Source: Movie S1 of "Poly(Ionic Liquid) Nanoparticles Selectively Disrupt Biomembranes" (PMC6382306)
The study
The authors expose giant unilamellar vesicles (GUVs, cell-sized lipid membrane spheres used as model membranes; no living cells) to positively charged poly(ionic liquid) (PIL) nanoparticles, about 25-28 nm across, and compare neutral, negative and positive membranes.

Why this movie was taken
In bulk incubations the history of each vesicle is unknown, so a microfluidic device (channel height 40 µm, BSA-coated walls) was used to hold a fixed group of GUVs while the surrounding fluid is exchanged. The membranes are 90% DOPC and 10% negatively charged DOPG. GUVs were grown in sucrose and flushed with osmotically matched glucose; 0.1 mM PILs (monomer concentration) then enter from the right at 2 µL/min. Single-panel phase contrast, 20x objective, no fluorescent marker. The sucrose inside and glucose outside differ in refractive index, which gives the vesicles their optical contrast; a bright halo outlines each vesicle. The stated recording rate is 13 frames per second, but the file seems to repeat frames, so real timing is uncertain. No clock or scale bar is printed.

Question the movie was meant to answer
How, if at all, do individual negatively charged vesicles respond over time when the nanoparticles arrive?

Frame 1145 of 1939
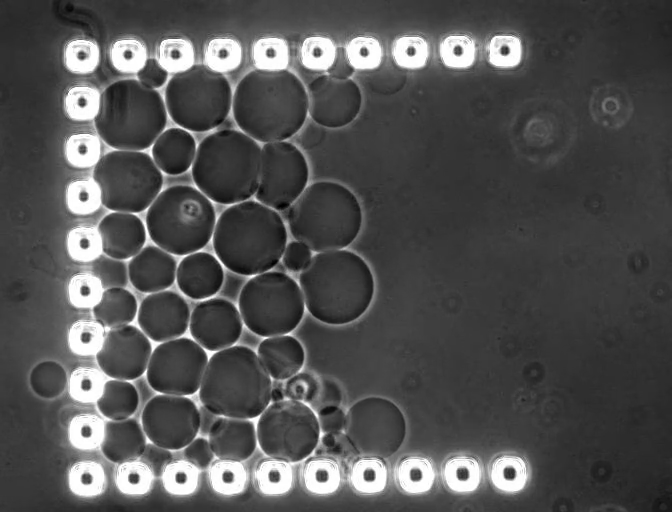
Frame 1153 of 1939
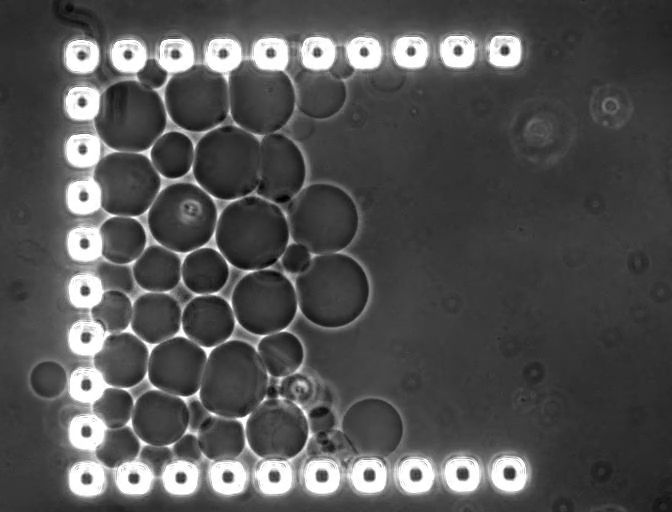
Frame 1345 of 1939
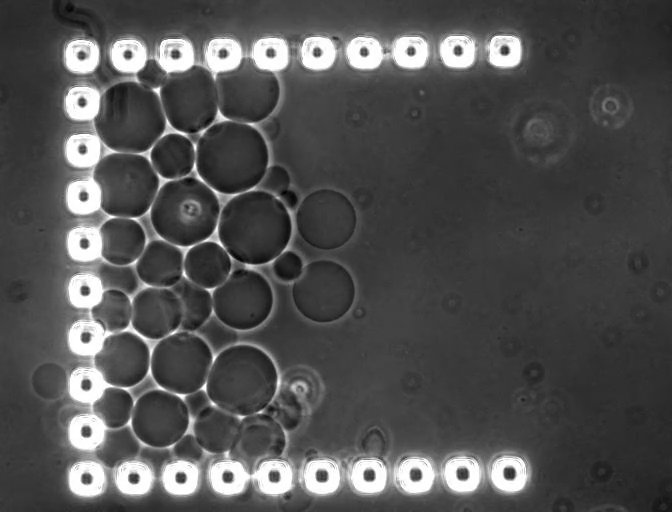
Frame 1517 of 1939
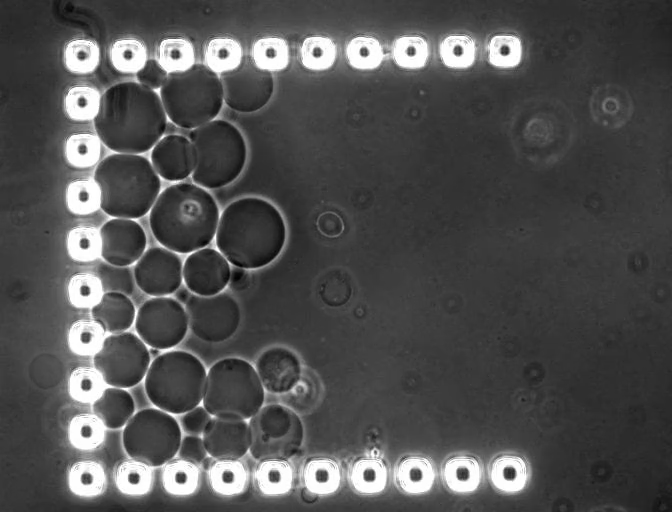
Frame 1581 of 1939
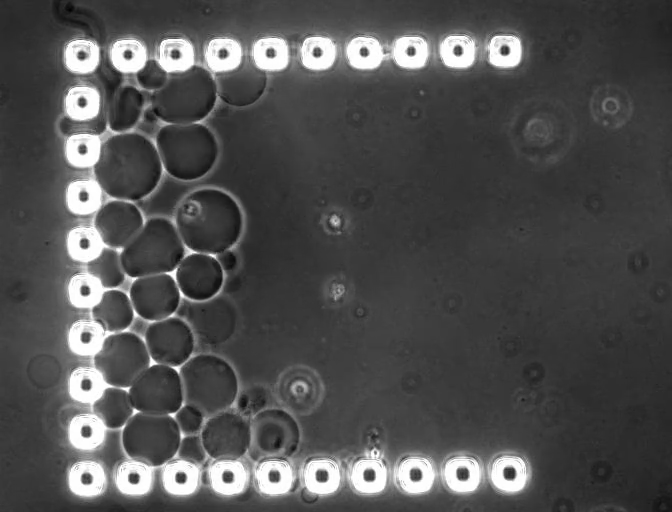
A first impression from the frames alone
Contraction speeds up as the closed rings get smaller, so the remaining membrane does not simply set the loss rate. Seen: both lumens match the surroundings before most of the shrinkage. The rims then contract smoothly, slowly between 1345 and 1439 and faster between 1439 and 1517, and collapse to clumps by 1581. Read roughly by eye, the squared diameter falls at a nearly steady rate from 1383 to 1517. Inference: uptake in proportion to remaining area would make the diameter decay ever more slowly, and diffusion-limited delivery to a sphere would make it fall linearly. Acceleration suggests that supply keeps rising, that aggregates already on the membrane pull in more bilayer, or that volume drains faster as pores grow. This is a simple kinetic test of mechanism that the end state cannot give.

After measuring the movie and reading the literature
Vesicles under nanoparticle attack shrink faster when smaller
In one movie, three of four tracked lipid vesicles exposed to charged nanoparticles clearly shrank faster as they got smaller, so loss in proportion to the remaining membrane does not describe them, but the cause could not be tested.

Cause first: this unlabelled single movie cannot test it, and local nanoparticle dose is unknown. What can be tested is the shape of the shrinkage.

When positively charged nanoparticles reach this raft of negative vesicles, two large front vesicles come free, lose nearly all contrast and shrink as round outlines before ending as bright clumps. Circle fits with two edge definitions confirm that they speed up. The upper radius falls at 48 px per 1000 frames at frame 1353 and about 200 at 1493; the lower goes from 47 to 261. Fractional area loss rises about tenfold or more. Loss in proportion to remaining membrane fits worst; linear radius also fails. Of four vesicles tracked, three accelerate in radius; the fourth is irregular and ends with a linear radius.

The reader's steady fall in squared diameter to frame 1517 is not right. Area loss is steady, at 35-38 px2 per frame, only until about frame 1400-1420. It then rises to about 90 and drops again. Two-line fits bend at frames 1425 and 1457, but with the dark rim the bend hardly beats a quadratic for the upper vesicle, and a smooth R^5 law also fits it, so a sharp switch is not established. This plateau-and-rise is clear in two of four vesicles, both neighbours. The rise precedes the rim's change from dark to bright, which biases later fits.

A packed vesicle shows no speed-up over the same frames, so recording speed is an unlikely cause. The exposed vesicles rise at different times, against one chamber-wide supply ramp, but local supply is not excluded: both front vesicles doubled their loss as they came free, around frames 1240-1340.

My leading inference, at about 40%, is that membrane coated with particles is gathered into aggregates that draw in more. Specks appear on the two rims around the rise and the lipid ends in a clump. A rough count suggests newly arriving, singly wrapped particles are too few at the peak. Pore drainage remains possible: the lower vesicle follows R^4, but the others do not.

The paper already plots most of this. Figure S5B shows volume of the lower vesicle and of the third vesicle falling nearly linearly to zero, which implies acceleration, without comment. A silica study assumed exponential area decay, which fails here; melittin gives a similar surface-particle, shrink and condense sequence. What remains new is a modest kinetic reading.

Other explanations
1. Rising local PIL supply (about 30%). For: PILs are being washed in; U and L both roughly double their area loss at about f1240-1340 while still large, as they come free of the pack; the paper says onset follows position. Against: side-by-side U and L rise 32 frames apart, B over 100 frames earlier, P shows no rise over f1421-1481 (but was sheltered). Not excluded; this was a stated refuting condition.
2. Volume drainage through pores sets the rate (about 22%). Constant tension and pore size predict R^4 linear in time (inference). For: L fits R^4 well (rms 0.12 edge, 0.20 dark). Against: U to f1473 prefers R^5, B prefers R^3, U over the full window rejects R^4 (1.24). The best exponent changes with window, so it is not diagnostic.
3. Area-proportional uptake (<3%): rejected for U and L.
4. Diffusion-limited delivery at constant concentration, linear R (<5% for U and L): rejected there, but late P fits it (rms 0.14) and it may describe that vesicle.
5. Timing, focus or fitting artefact (<5%): two edge definitions agree before the rim change and no timing jump was found; U's very last phase (near-linear R) lies after the rim change and is less reliable.

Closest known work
Nearest: PMC6382306 (source, opened): the same vesicles' near-linear volume curves are in S5B. Left as new: only the reading as a rate law, the area-loss plateau and later rise in U and L, and the explicit rejection of exponential area loss.
PMC4311713 (opened): silica nanoparticles taken up by DOPC GUVs; area followed over time, loss over 50% with volume leaving through pores. It assumes uptake proportional to area and fits exponential decay (relative rate 3-5 x10^-3 per s); that law fails for U and L. Differs in particle charge, lipids and constant dose.
PMC3705284 (opened): melittin on PG liposomes, 'phased shrinkage': particles form on the surface, then rapid shrinkage to a bright condensed aggregate. Same sequence and end state; other agent; no radius-time law in the passages read.
PMC8188222 (opened): charged GUVs collapse into tubes after poration, by pore expansion and much faster.
PMC11481189 (abstract only): oxidation-driven vesicle explosion.

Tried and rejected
Single power law: free exponent 0.23-0.53 for U, L and B and 0.82-0.95 for P, depending on window, so no law is claimed. Global recording-speed change: argued against by packed P. P as a clean repeat: rejected, jumps near f1500-1590 when the pack moves, then linear radius. B as a clean two-stage repeat: weak, its bend is near the end of the window. Vesicle S in the lower pack: track unusable. Tracer velocity in the acceleration window: too few tracers. Not run: bend against free power law on one window, speck timing in B and P, local PIL dose (no signal for it). Literature searches found no two-stage area-loss law, in open-access titles and abstracts only.

